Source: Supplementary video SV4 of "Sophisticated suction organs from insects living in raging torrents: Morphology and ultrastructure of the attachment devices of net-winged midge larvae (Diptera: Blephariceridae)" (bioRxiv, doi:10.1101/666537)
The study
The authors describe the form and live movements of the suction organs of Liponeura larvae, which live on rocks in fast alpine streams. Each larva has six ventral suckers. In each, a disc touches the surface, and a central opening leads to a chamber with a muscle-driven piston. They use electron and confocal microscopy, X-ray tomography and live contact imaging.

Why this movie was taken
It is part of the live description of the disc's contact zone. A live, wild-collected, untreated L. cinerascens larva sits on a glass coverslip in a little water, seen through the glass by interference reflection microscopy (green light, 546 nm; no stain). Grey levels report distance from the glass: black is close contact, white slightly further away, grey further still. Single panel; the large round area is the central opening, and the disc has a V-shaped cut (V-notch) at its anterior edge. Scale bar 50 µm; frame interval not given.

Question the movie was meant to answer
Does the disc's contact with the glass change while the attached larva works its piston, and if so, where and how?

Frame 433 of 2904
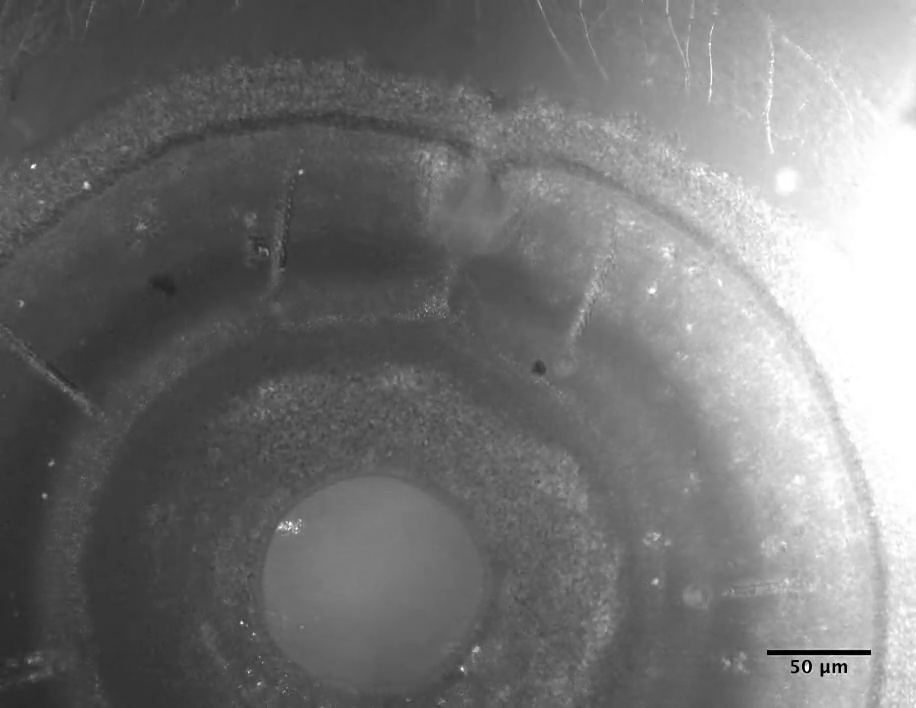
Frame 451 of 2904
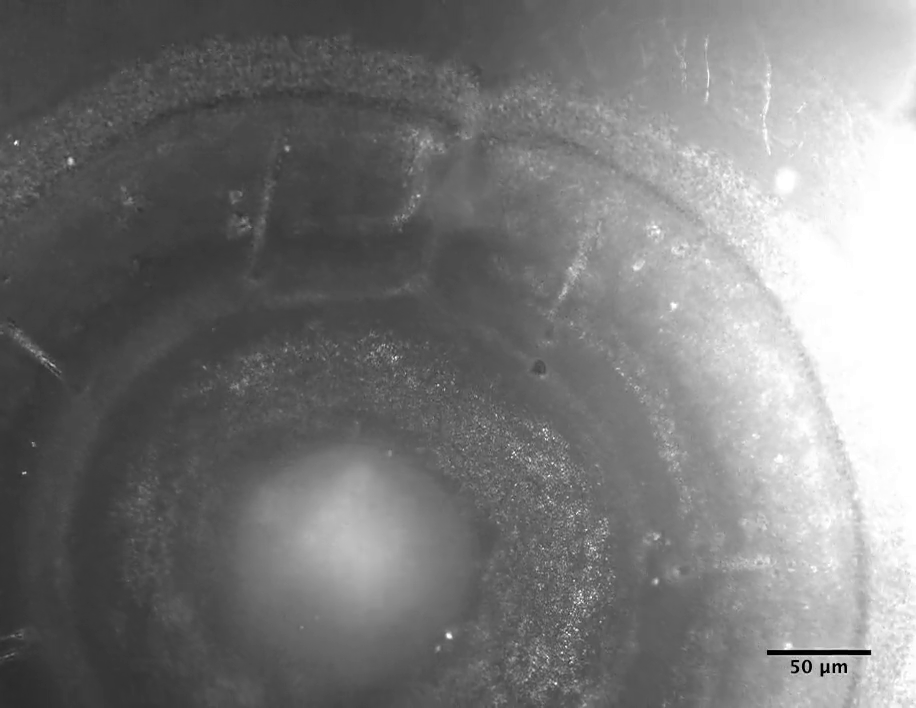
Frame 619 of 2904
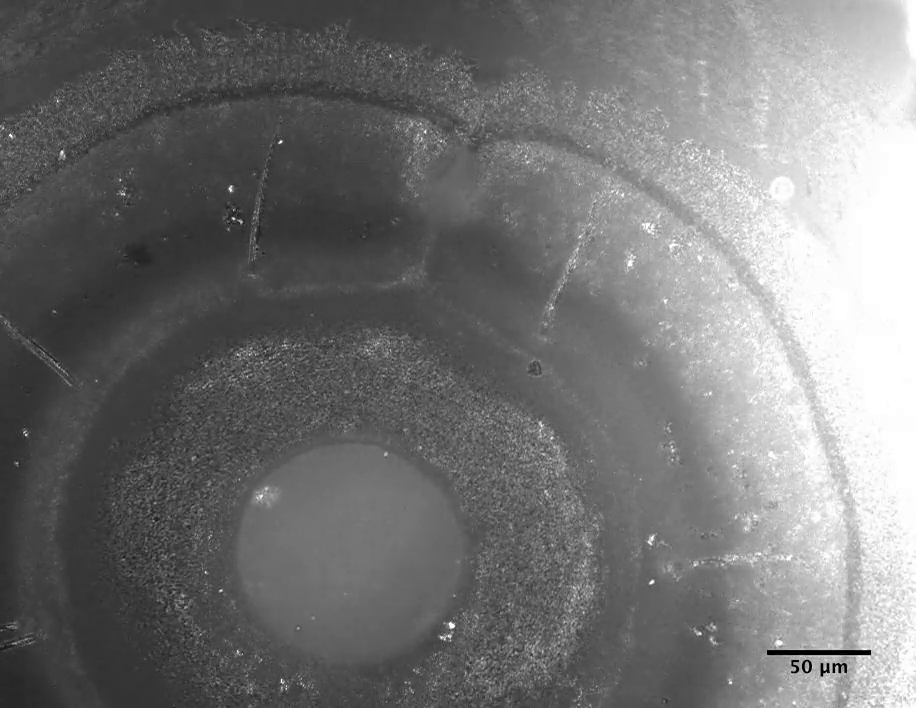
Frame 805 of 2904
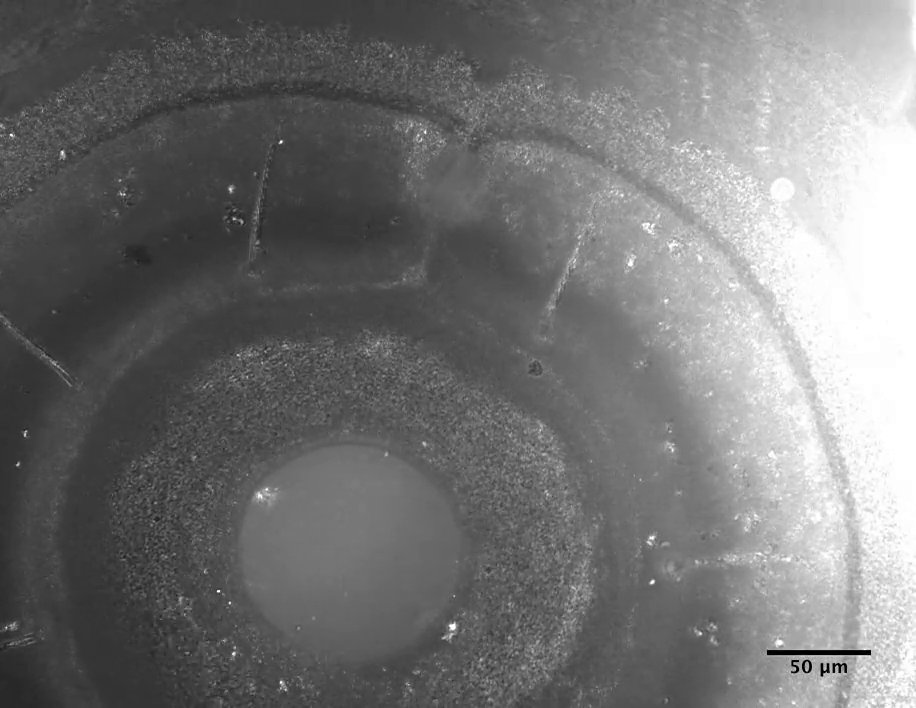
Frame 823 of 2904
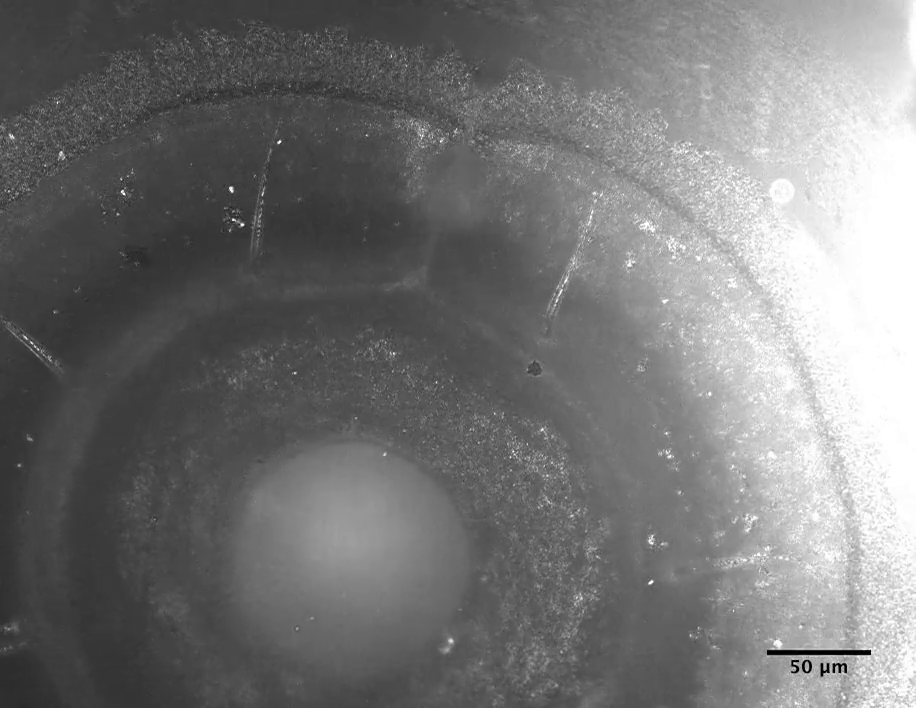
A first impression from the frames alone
Attached sucker slides forward in two discrete steps without detaching. Frames: the disc moves about 16-17 µm forward past the stationary speck at about 433-466 and again at 2026-2110, while the rim stays traceable. Before each step the outside hairs advance over the gripping disc, and the notch lips pale. Inference: the larva loads the sucker by leaning, partly releases it, and lets it catch up. This creeping mode would avoid full detachment in fast water. Only two cases are seen.

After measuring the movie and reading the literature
Loosened midge sucker slips forward across glass
In one filmed sucker of one midge larva, two of five losses of grip were followed by the sucker slipping 18-19 µm over the glass, and both came after the body had moved forward, but the rear of the sucker is out of view so a brief partial lift cannot be ruled out.

A net-winged midge larva holds to rock with six suckers. To release one it opens a notch in the front rim, lets water in and lifts the disc. In SV4 one disc does something smaller: it shifts across the glass twice without the notch opening wide.

First, what is missing. Only one disc of one larva is filmed, the rear rim is out of view, and neither pressure, force nor the other suckers were recorded. No other movie offers an independent test: SV6 is the end of the same sequence, and SV5 has no proven glass mark.

The motion is real. A dark speck and a second spot keep a constant spacing, follow the operator's stage shifts, and so are on the glass. Against them the disc moved 19.2 µm at frames 426-501 and 18.2 µm at 2016-2131, the second in two sub-steps. Other 25-frame moves were at most 4.5 µm. The first reader's 16-17 µm is the forward component.

Both slides began as the grip weakened, judged from the rim line. Five such drops occur; 2 of 5 were followed by a slide, and the other three by 1.1-2.5 µm. Before both slides three body trackers had advanced 16.5-19 µm. Before the other drops the hair tracker had barely changed. A rerun independent check supports this recent advance.

Several measurements count against a tidy story. One skin window advanced 9.4 µm before a drop without a slide. The standing offset between body and disc does not separate the cases, so I withdraw that argument. At low grip, around 920-1150, the body advanced about 12 µm and the disc only about 3 µm. At slide 1 the inner-zone texture rose where simple shrinkage of contact would lower it, and the zone blurred, so a partial lift remains possible. Notch paling is common in quiet frames and is no specific trigger.

The paper uses SV4 for piston-driven contact change and mentions notch twitching without full detachment; I found no sliding in the passages read, Figs 3, 4 and 6, or the supplement text. The nearest paper opened, from the same group, describes notch opening before detachment and discusses rim sliding as failure. Frutiger's 1998 gait study was not read.

Seen: two slips and the body movement before them. Inferred: a pulled, loosened disc gives way. Untested: a deliberate creeping gait and any benefit in fast water; squirming on smooth glass could give the same film.

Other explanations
(1) Partial lift or step, with the rear or inner zone leaving the glass. For: rear rim unseen; at slide 1 the inner zone and opening blur and texture ratio rises 0.90 to 1.97. Against: the visible rim line falls no lower than in quiet periods, and a smaller texture rise (1.15 to 1.45) occurs at the 801 drop with no slide. About 0.25, mainly for slide 1.
(2) Passive slip caused by the preparation: smooth glass, little water, a squirming larva. For: only glass was tested, and several small lateral moves occur. Compatible with slip mechanically but removes the gait. About 0.45 as the cause of the behaviour (overlaps the best explanation).
(3) Stage motion or a speck not on the glass. Against: two marks agree and the stage-shift control passes. About 0.03.
(4) Notch opening triggers the slide. For: slight widening at slide 2. Against: same paling in quiet frames, no wide opening as in SV5. About 0.1.
(5) Deformation of the disc. Against: rigid-fit residual about 1-2 px during slides of about 37 px. About 0.02.

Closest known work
Nearest opened: PMC8565926 (eLife 2021, same group; keyword passages). Same: IRM of live blephariceride suckers, V-notch opening immediately before detachment, shear forces. It discusses inward rim sliding as a failure of suction cups. Differs: no forward slip of an attached disc in the passages read.
PMC7286893 (Sci Rep 2020, Blepharicera; opened, keyword passages). Same: crawling on suckers; fluid enters by the nick at detachment. Differs: one sucker detaches while others hold. It cites Frutiger 1998 on six gait patterns, which I did not read and which may already describe this.
Search results only, not opened: PMC10408705 and PMC6851163 (rock-climbing fish that slide or crawl while adhering), PMC11091155 (snail-inspired sliding suction). Same general kind, other animals.
Left as new: two measured slips of one blephariceride disc relative to the glass, with notch not widely opened.

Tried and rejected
Rejected: that standing body-ahead-of-disc offset predicts a slide (my earlier reading from one hair tracker; other trackers disagree). Only recent body advance is kept. Rejected: that both slides begin with shrinkage of the central patch (true of the ratio at slide 2; it rises at slide 1). Rejected: notch paling as a specific trigger. SV5 not counted as a repeat, because marks fixed in the image may be camera dust. SV6 not counted, because it is the same sequence. Failed runs: a check (no output, replaced by 4-5) and a check (error, rerun as). Time in seconds not used.

